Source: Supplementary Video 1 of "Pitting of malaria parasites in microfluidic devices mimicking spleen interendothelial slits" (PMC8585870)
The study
The authors built two microfluidic devices with slits modelled on the interendothelial slits of the human spleen, and test what mechanical squeezing alone, with no phagocytic cells present, does to human red blood cells infected with the malaria parasite Plasmodium falciparum (3D7, cultured and enriched for ring stages).

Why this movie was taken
To watch single cells at the narrowest slits directly, alongside bulk measurements on collected cells. It shows the model 1 device: square columns of 50 × 50 µm separated by slits, here one 2 µm wide and 50 µm long. Blood is pushed through by a syringe pump (5 µl/min is the stated set flow) at room temperature. Single greyscale view from a laser scanning confocal microscope, 25× water objective; no fluorescent marker is described for the movies. Infected cells are recognised by hemozoin, a dark dot inside the cell. No clock or scale bar; the original recordings are described as 10 s long, but this file is edited, so its timing is uncertain. The on-screen flow direction is not stated.

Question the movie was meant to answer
What happens to an infected red blood cell, and to the parasite inside it, at a 2 µm slit?

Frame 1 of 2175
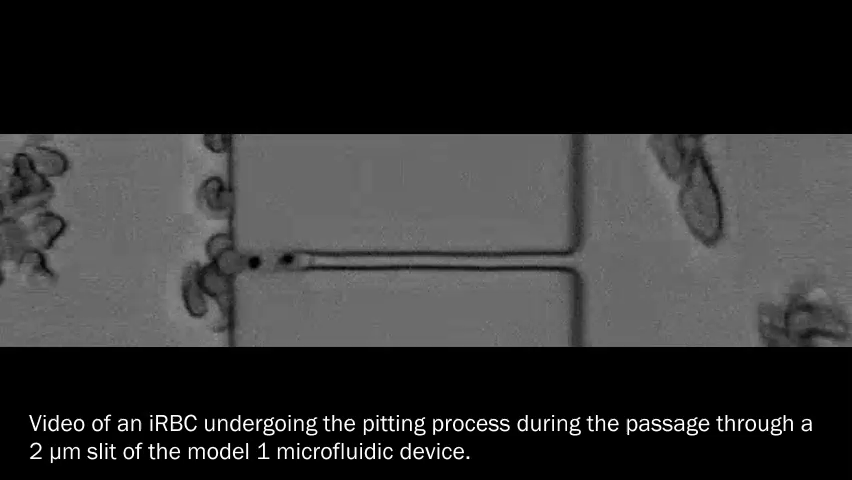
A human red blood cell is a nucleus-free sac of fluid haemoglobin inside a membrane backed by a spectrin network. With membrane area to spare for its volume, it can fold and stretch through gaps much narrower than its resting diameter of about 8 µm. In the spleen, slits between endothelial cells test that ability. Plasmodium falciparum adds a stiffer body, which digests haemoglobin and stores the haem as dense hemozoin. The spleen can "pit" such a cell, removing the parasite while the red cell survives. The caption announces pitting, but this frame cannot yet show it. With no phagocytes here, the test is whether squeezing alone can separate parasite from host.

At this moment, red cells are folded and crowded against the column faces on one side of the 2 µm slit, which makes that side the probable upstream entrance. Just inside the mouth, an infected cell appears to be confined, with a faint curved front ahead of two dark dots. The dots mark hemozoin, probably with parasite material around it. They could belong to two parasites in one cell or to two cells in file, because the rear boundary is lost among the cells at the mouth. The rest of the slit looks empty.

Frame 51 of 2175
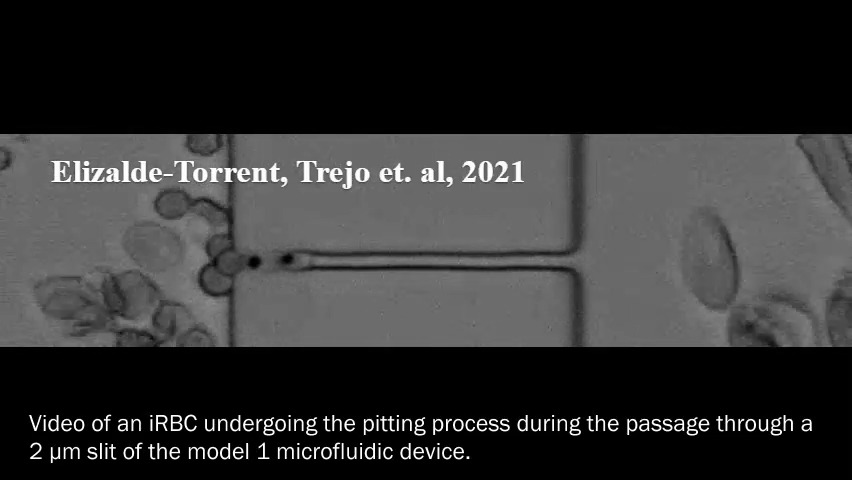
The infected cell is stalled in the slit entrance. Both hemozoin dots and the curved front ahead of them hold their positions throughout, while red cells in the open channels on either side are replaced from one view to the next. Flow is therefore still running, and the stall is local. The pressure drop along this slit is probably balanced by wall friction, by the stiff parasite material, and perhaps by a wide rear that has not yet squeezed in, while most blood takes the easier route around the column.

A small cluster of rounded cells also stays at the mouth, whereas other red cells touch the column face and leave. That selective holding strengthens the case that this is the upstream side. The roundest body, sitting directly behind the rear dot, could be the infected cell's own uninserted rear or a separate cell plugging the entrance. The spacing between the dots is unchanged, so nothing yet shows the parasite separating from its host.

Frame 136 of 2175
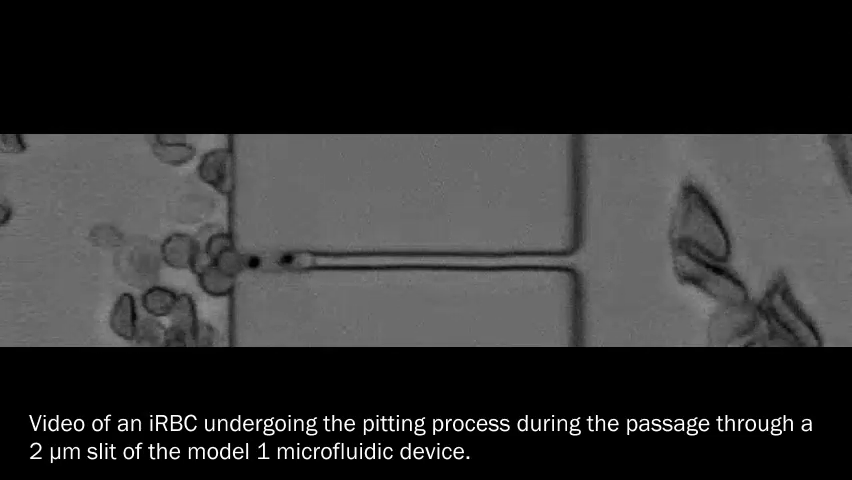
The parasites are still stalled, but their host has begun to creep past them. Both hemozoin dots keep their places and spacing, while the pale tip ahead of them advances about 0.4 µm deeper into the slit. The push at this slit is therefore too weak to move the parasite material but enough to draw membrane and fluid haemoglobin slowly forward, too slowly to notice from one view to the next.

The crowd behind changes much faster. Red cells arrive at the mouth, fold or flatten against neighbours and are replaced, while the rounded body directly behind the rear dot persists throughout. That body is therefore held more firmly than its visitors, as expected if it is the infected cell's uninserted rear or a separate cell wedged in the entrance; no resolved boundary decides between them. The passing cells could briefly alter the load on the plug, but the dots show no response.

Beyond the slit, cells look long and spindle-shaped, probably because they travel faster in that channel, although line-by-line scanning can stretch moving cells, so this is not a reliable measure of deformation.

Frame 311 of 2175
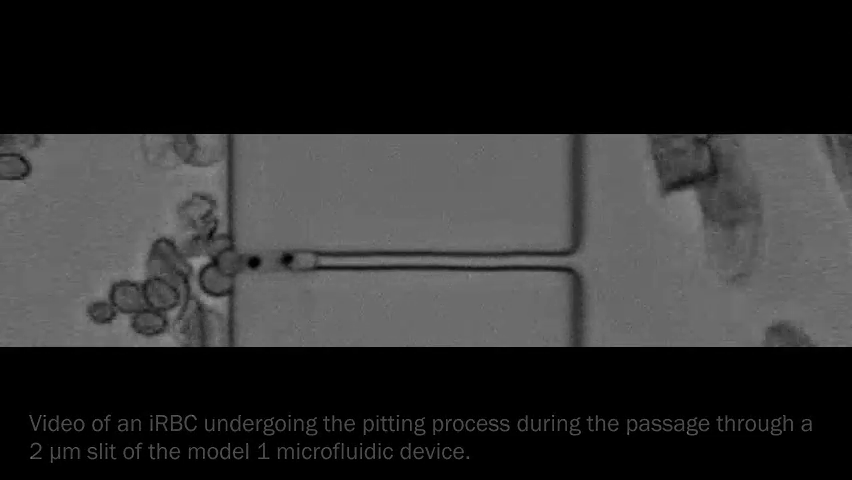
The host portion keeps creeping while the parasites stay arrested. Both hemozoin dots hold their places and spacing, but the pale, dot-free tip advances another 0.35 µm or so, about 0.7 µm in all since the start. Membrane and some cell contents can thus feed into the slit ahead of the parasites while stiff material, or something farther back, anchors the rest. The advancing portion is almost as pale as the fluid ahead of it, so it probably holds only a thin layer of haemoglobin so far.

Two rounded neighbours, as well as the body directly behind the rear dot, stay at the mouth while groups of red cells come and go. My earlier argument that this body's persistence sets it apart therefore weakens: a small cluster is held together, probably by residual suction into the partly blocked slit, by contact or by adhesion. Because passing crowds produce no visible response in the dots, their collisions seem to add little to the force along the slit.

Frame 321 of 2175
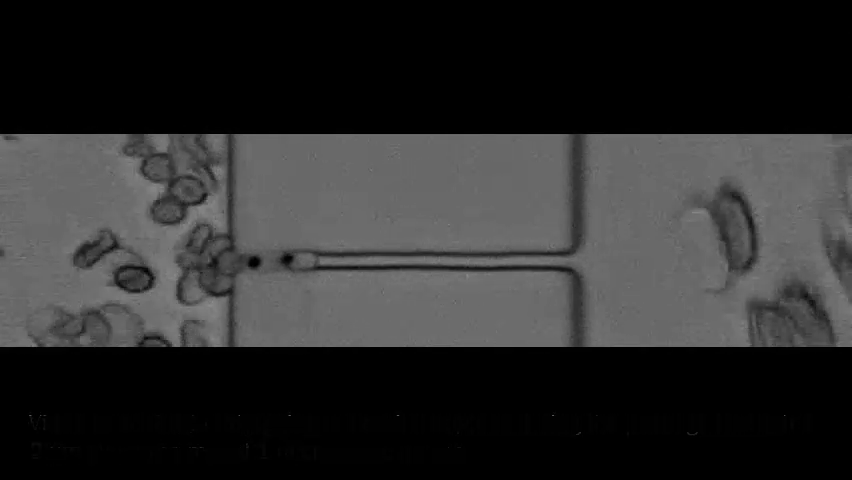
The infected cell stays arrested, with both hemozoin dots and the pale tip ahead of them unmoved, so squeezing has still not separated parasite from host. The bypass flow is now clearer: one recognisable group of rounded red cells travels along the column face, past the slit mouth and onward, without being drawn in. A folded cell and its rounded companion follow the same way. Any suction into the blocked slit is therefore too weak or too short-ranged to capture cells a few cell widths away.

The group keeps its neighbours but turns as it goes, its outer end overtaking the end near the column. Faster flow away from the wall would produce this, and the cells' staying together suggests that they adhere, though the cause is unknown.

At the mouth, the rounded body behind the rear dot remains, while folded and pale cells now lean against it. This added crowding still produces no visible advance.

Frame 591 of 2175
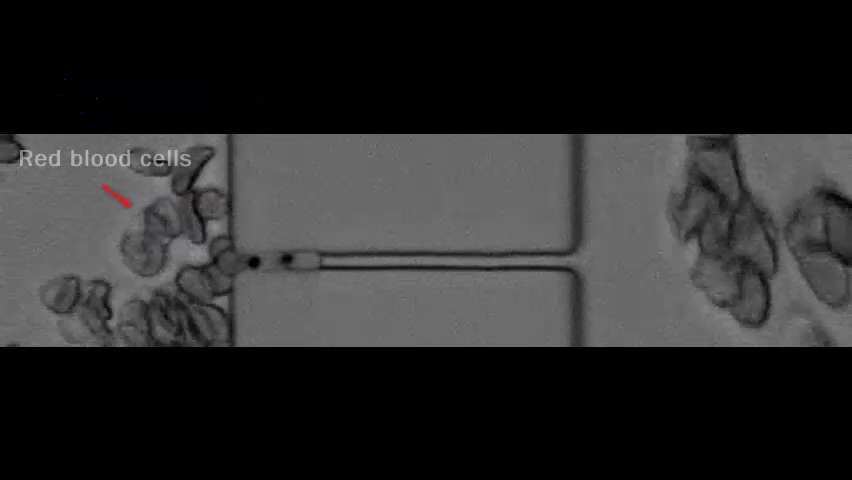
The parasites remain jammed, and the movie's flow arrow now confirms that the crowded mouth is upstream and that the pale, dot-free host portion leads into the slit. The pressure drop therefore pushes from behind the rear dot, and the host still yields to it: the tip advances about 0.55 µm more, roughly 1.3 µm since the start, while neither hemozoin dot moves. Host material is being drawn away from its parasites, although nothing has yet separated.

A brief lull gives a useful test. The upstream crowd almost clears, then red cells return in a dense group, some packed face to face like a loose stack, and the dots respond to neither change. The jam thus probably depends on the confined cell and its immediate plug, not on the crowd's weight.

The lull also exposes the plug: the rounded body behind the rear dot and a rounded cell on each side of it stay put after most neighbours leave. The body looks truly lodged in the mouth, but whether it is the host cell's own rear or a second cell is still unresolved.

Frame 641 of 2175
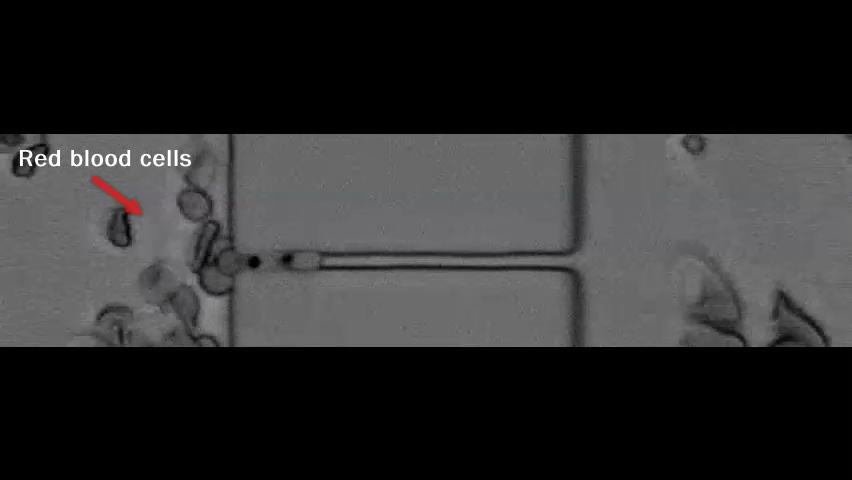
The parasites stay jammed in the slit entrance, and their host continues to creep ahead of them. Taking the 50 µm slit as a ruler, the unmoved dots are about 5 µm apart and the pale tip now reaches about 13 µm in, some 0.1 µm farther than at the last view and 1.4 µm farther than at the start. One stretched red cell might span that length, so it does not tell us whether one host or two lie in file. The steady advance of a continuous tip from fixed dots does favour one deforming host over a separate cell ahead, which could simply have moved on.

The visible turnover is outside. The "Red blood cells" label marks the upstream crowd, which swells and then thins to a few cells, while cells in the far channel pass as loose files and singles. Folded and rounded visitors lean on the mouth and leave, but the body behind the rear dot and its two rounded neighbours are the same cells as before. The cluster is therefore not simply exchanging members; something visitors lack holds these three. The parasites show no response and no separation from their host.

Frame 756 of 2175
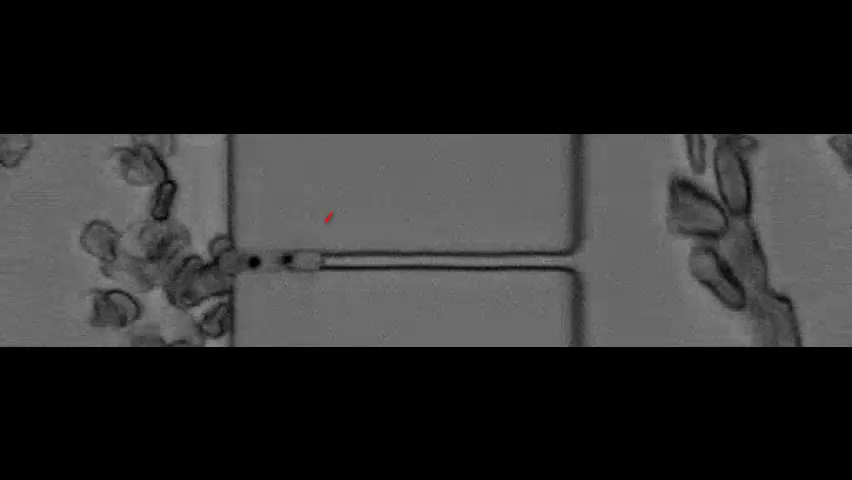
The parasites remain jammed while their host creeps on more slowly: the pale tip gains less than 0.2 µm as several crowds gather and disperse behind it, and both hemozoin dots stay put. Red cell membrane normally adjusts to a new load within a fraction of a second, so this slowing advance is probably limited by friction or by host material squeezing past the parasites, not by membrane elasticity alone. The leading portion is also becoming less pale, probably because haemoglobin is filling it or because it is thickening to fill the slit's depth.

The body behind the rear dot and its two rounded neighbours remain as visitors thin out, until another dense group covers them. That supports stable holding of these three, but not continuity between the rear body and the infected host.

The conspicuous dots add a clue about parasite age. In other work, rings younger than about 6 hours show no detectable hemozoin, while rings of 10–16 hours reliably do (PMC4021049), so these are probably late rings or more mature, stiffer parasites. In the far channel, some cells pass as end-to-end chains, consistent with adhesion, while the parasite material shows no separation from its host.

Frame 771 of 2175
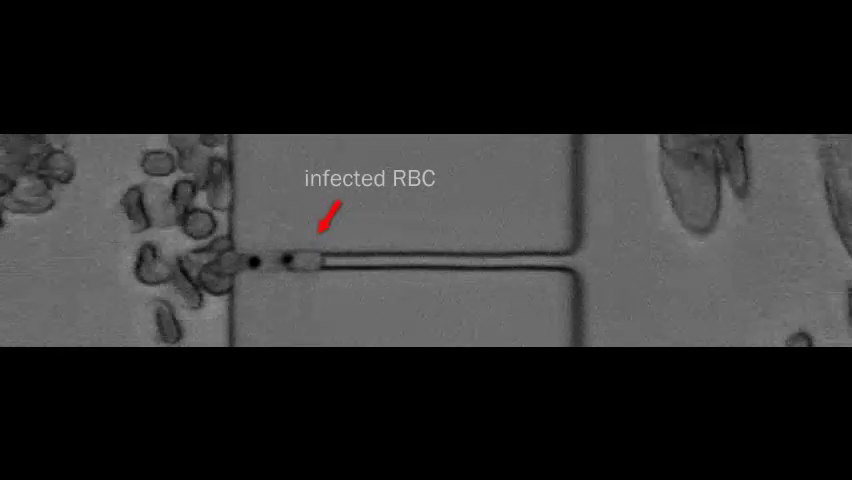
The infected cell is still jammed, and over this short stretch neither its parasite material nor its pale leading portion visibly moves. The authors' label now names a single "infected RBC" and points to that leading portion, which supports reading it as host membrane and haemoglobin ahead of the front hemozoin dot. This modestly favours one host, but the arrow does not show whether the rear dot lies inside the same membrane.

Upstream, the red cell crowd is replaced by a looser mix of rounded, folded and edge-on cells, while the body behind the rear dot stays in the mouth. These visitors still bend and turn freely where there is room, so the arrest remains specific to the confined cell and its plug.

One caution: the movie holds each view for about four frames, so only a few views fall in this stretch. Creep as slow as that seen so far would not show here, and the apparent stillness is not evidence that the host has stopped advancing.

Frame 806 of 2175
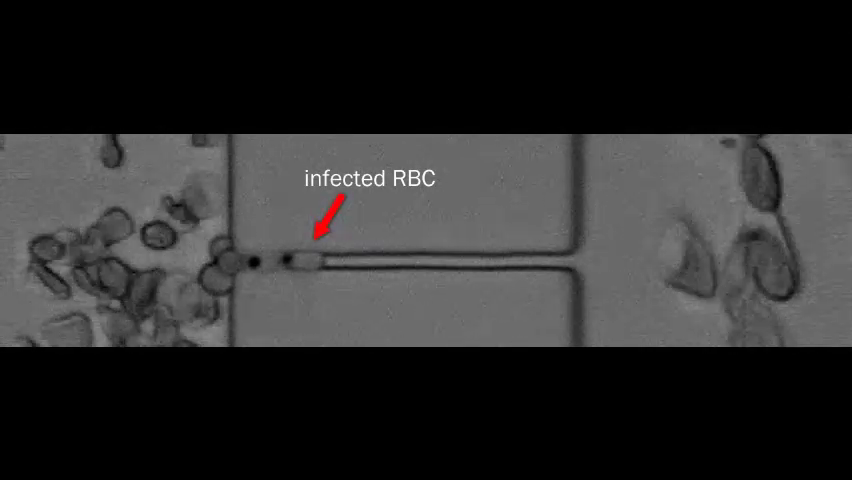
The infected cell is still jammed, with both hemozoin dots and the pale leading portion in place to within the limit of measurement, so parasite and host remain together. As the upstream crowd thins, the plug is again exposed as the same three cells or cell parts: the rounded body in the mouth behind the rear dot, flanked by a rounded cell on each side. A passing group now tests how firmly they are held. Edge-on and folded red cells ride up the column face, press against the trio, then slide past together, leaving it unmoved. Crossflow can thus peel visitors away but not these three, perhaps because only cells right at the mouth feel the weak leak into the slit; adhesion could also hold them.

Another dense group follows the same path without disturbing the jam. In the far channel, a thin strand appears to link two cells, possibly membrane drawn out where they adhere, although scanning of fast-moving cells could exaggerate it.

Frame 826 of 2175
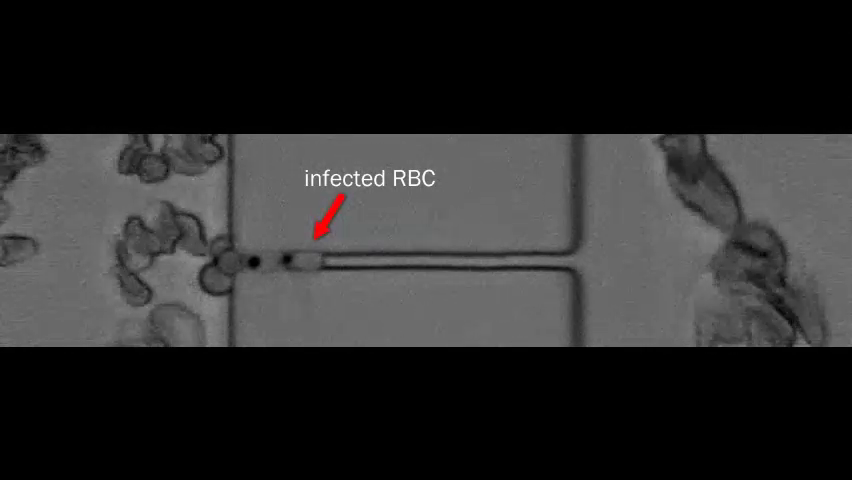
The infected cell remains jammed, with both hemozoin dots and the pale leading portion unmoved, so its parasite material still stays with the host.

Upstream, neighbouring red cells show how flow bypasses this resistance. A rounded cell and its folded partner slide along the column face past the mouth, while a pale cell and its crescent-shaped companion farther out cover clearly more distance. This difference fits drag near the wall, perhaps increased by contact with the held cells, and directly supports the velocity gradient I inferred from the earlier turning group.

The three held cells or cell parts withstand that sideways shear. One flank cell briefly looks angular under the crowd, then round again; it may have been dented and recovered elastically, or merely been overlapped by a visitor. An arched chain of folded cells now lies outside the mouth, joined end to end, but its closeness to the plug does not establish adhesion.

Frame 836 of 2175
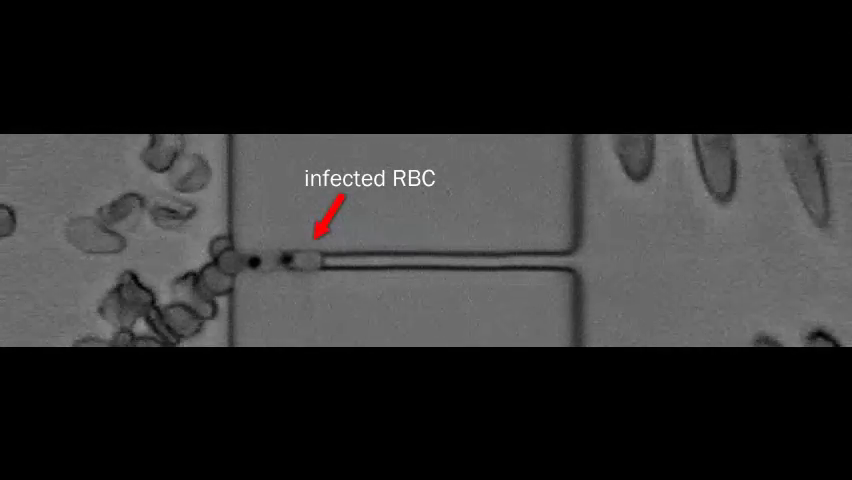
The infected cell is still jammed: both hemozoin dots and its pale leading portion are unmoved, and the slit ahead is empty, so no parasite material has been shed.

Upstream, the arched chain outside the mouth has moved on, so its closeness was not lasting attachment. A new chain of folded red cells now rides up the column face and meets the held trio, merging with the outline of one flank cell. If I match the cells correctly, this chain advances only about half as far as loose single cells nearby, some equally close to the wall. The held cells therefore probably brake it by contact or adhesion, though drag between its own linked cells and the column could also slow it.

In the far channel, a tangled, folded cluster gives way to three separate, smooth, tapering cells. The red cells thus arrive in uneven clumps with dilute gaps between them. Shear may elongate these separated cells, but scan skew probably contributes to their slant and length.

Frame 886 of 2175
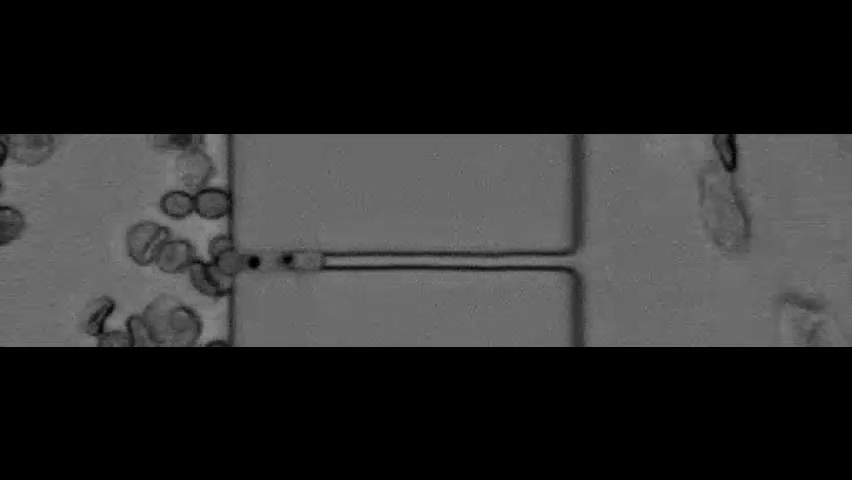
The infected cell remains jammed. Both hemozoin dots and the pale leading portion hold position, so squeezing has still not parted parasite from host.

Outside, the folded chain that seemed braked by the held cells first presses against them, with several cells stacked face to face, then is gone, leaving only the original trio at the mouth. Whatever contact or adhesion slowed it was weak enough for crossflow to break. The trio therefore seems held by something the visitors lack, probably the leak into the slit acting at very short range. New rounded and folded cells then lean on it in turn. The outer flank cell finally looks crescent-shaped, but a visitor overlaps it, so indentation is uncertain.

One passing cell has a spiky outline while its neighbours are smooth, which argues against a general scan artefact. It may be an echinocyte, a crenated form common in stored or cultured blood and usually less deformable, but a single view cannot confirm this.

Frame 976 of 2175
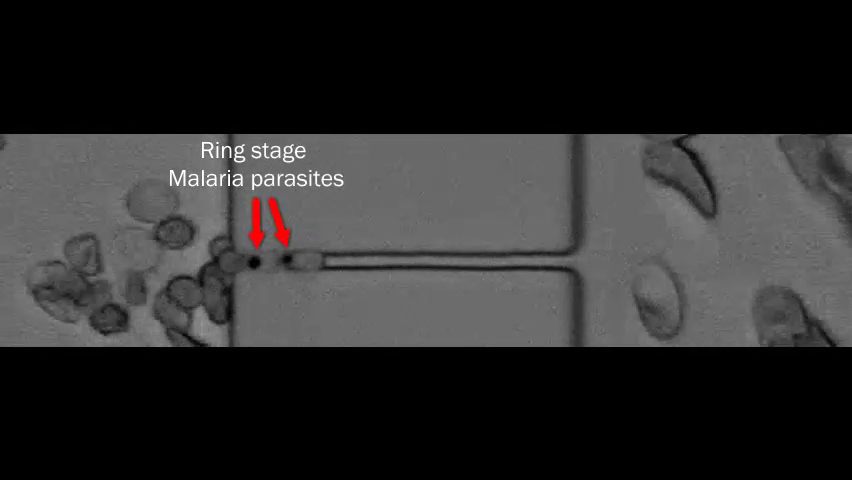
Both parasites are still jammed, and their host's leading portion hardly advances but goes on changing: as it loses its pallor it now approaches the contrast of the section between the dots, so haemoglobin is probably still filling it or it is thickening into the slit's depth. The authors now label the two dots "Ring stage Malaria parasites". With their single "infected RBC" label, this favours one host carrying two parasites, which the slit would force into single file, although no membrane is resolved around both. With hemozoin this visible, late rings fit best, but the image cannot stage them. In other work, ring-infected cells lose on average about 10% of their membrane area, and about half are held back by a filter of microbeads that mimics the spleen (PMC3610737). The host itself may therefore be somewhat short of spare membrane, as well as carrying stiff parasites and facing the unresolved rear plug.

Upstream, several red cells stack face to face against the held trio, like a short rouleau, then disperse, so their adhesion is weak and reversible. The flank cell that looked crescent-shaped is round again once exposed, consistent with elastic recovery or mere overlap. Visitors now cover it again, without moving the parasites.

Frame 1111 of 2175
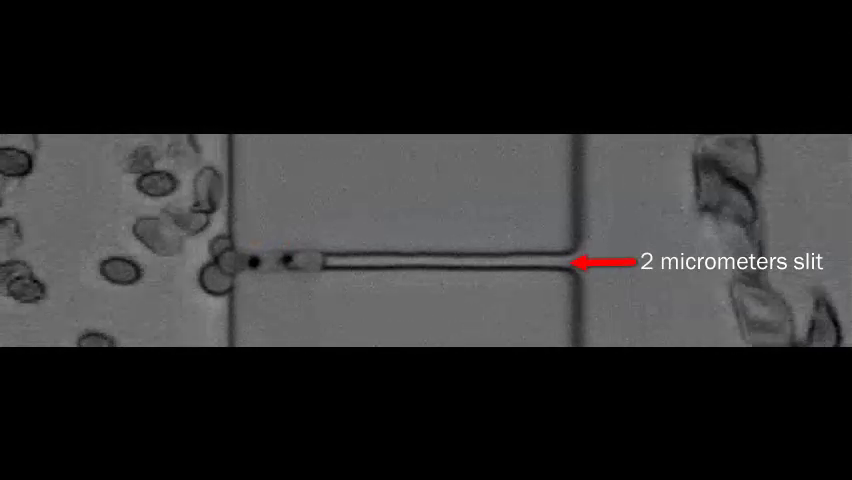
The parasites are still jammed, but the host's leading portion is visibly filling. It gains only about 0.1 µm in length, yet its haemoglobin contrast deepens until it is darker than the section between the two hemozoin dots, which does not change. The simplest reading is that haemoglobin-rich cytoplasm is moving past the front parasite into the part ahead of it, although thickening into the slit's unseen depth would look similar. Just ahead of the front parasite, the dark line of the slit wall is beginning to sharpen on one side, a hint that the host is pulling away from the wall there.

Elsewhere the cell fits tightly. The walls stand out as dark lines where there is only fluid, but these lines fade along most of the way from the mouth to the tip. Haemoglobin-rich cytoplasm bends light more like the column material than the fluid does, so the cell probably presses against both walls. A snug fit would raise friction and limit leakage, unless fluid escapes above or below the imaged plane, so contact or adhesion may help hold the trio at the mouth.

Upstream, face-to-face stacks press on the trio and give way to scattered, smooth oval red cells. The trio stays, and neither parasite moves or separates from its host.

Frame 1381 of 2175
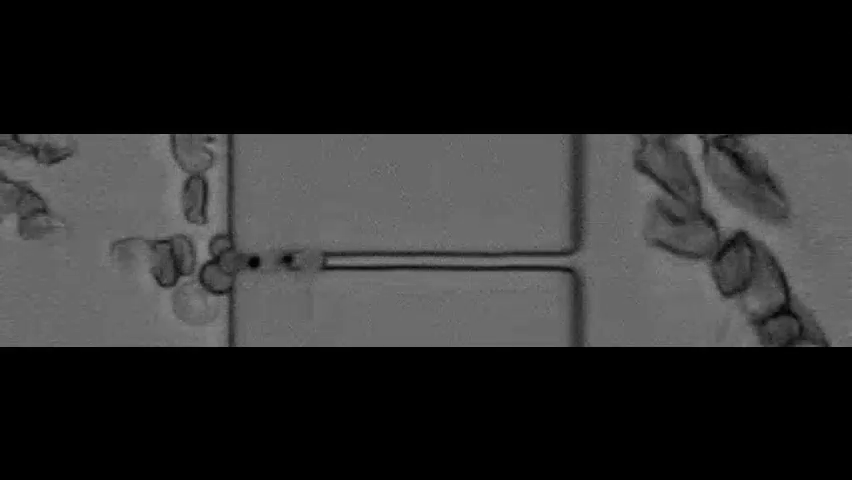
The parasites stay fixed while the host ahead of them is reshaped. The tip barely advances, by 0.1 µm at most, but the leading portion keeps darkening, so haemoglobin is probably still collecting there. Just ahead of the front parasite, wall lines now show on both sides, leaving a notch: the host seems to be narrowing into a waist between the parasite and the filled front. That shape is what pitting would need before a neck could pinch off, although no separation is visible yet.

At the mouth, neither relief nor renewed crowding shifts the parasites. At one point only a single folded red cell accompanies the held trio, then crowds lean on it again. The larger flank cell edges very slightly toward the slit, which fits a weak suction.

The far channel gives clearer evidence that these red cells adhere. One group passes as nested, curved cells stacked like a rouleau, with a thin strand running from it; later cells travel overlapped in a chain. In other work, plasma proteins or large polymers promote such stacking, but the cause here is unknown. The strand is roughly 16 µm long, more than an unstretched red cell seen edge-on. It could be drawn-out membrane, though scan distortion of a fast edge-on cell remains possible.

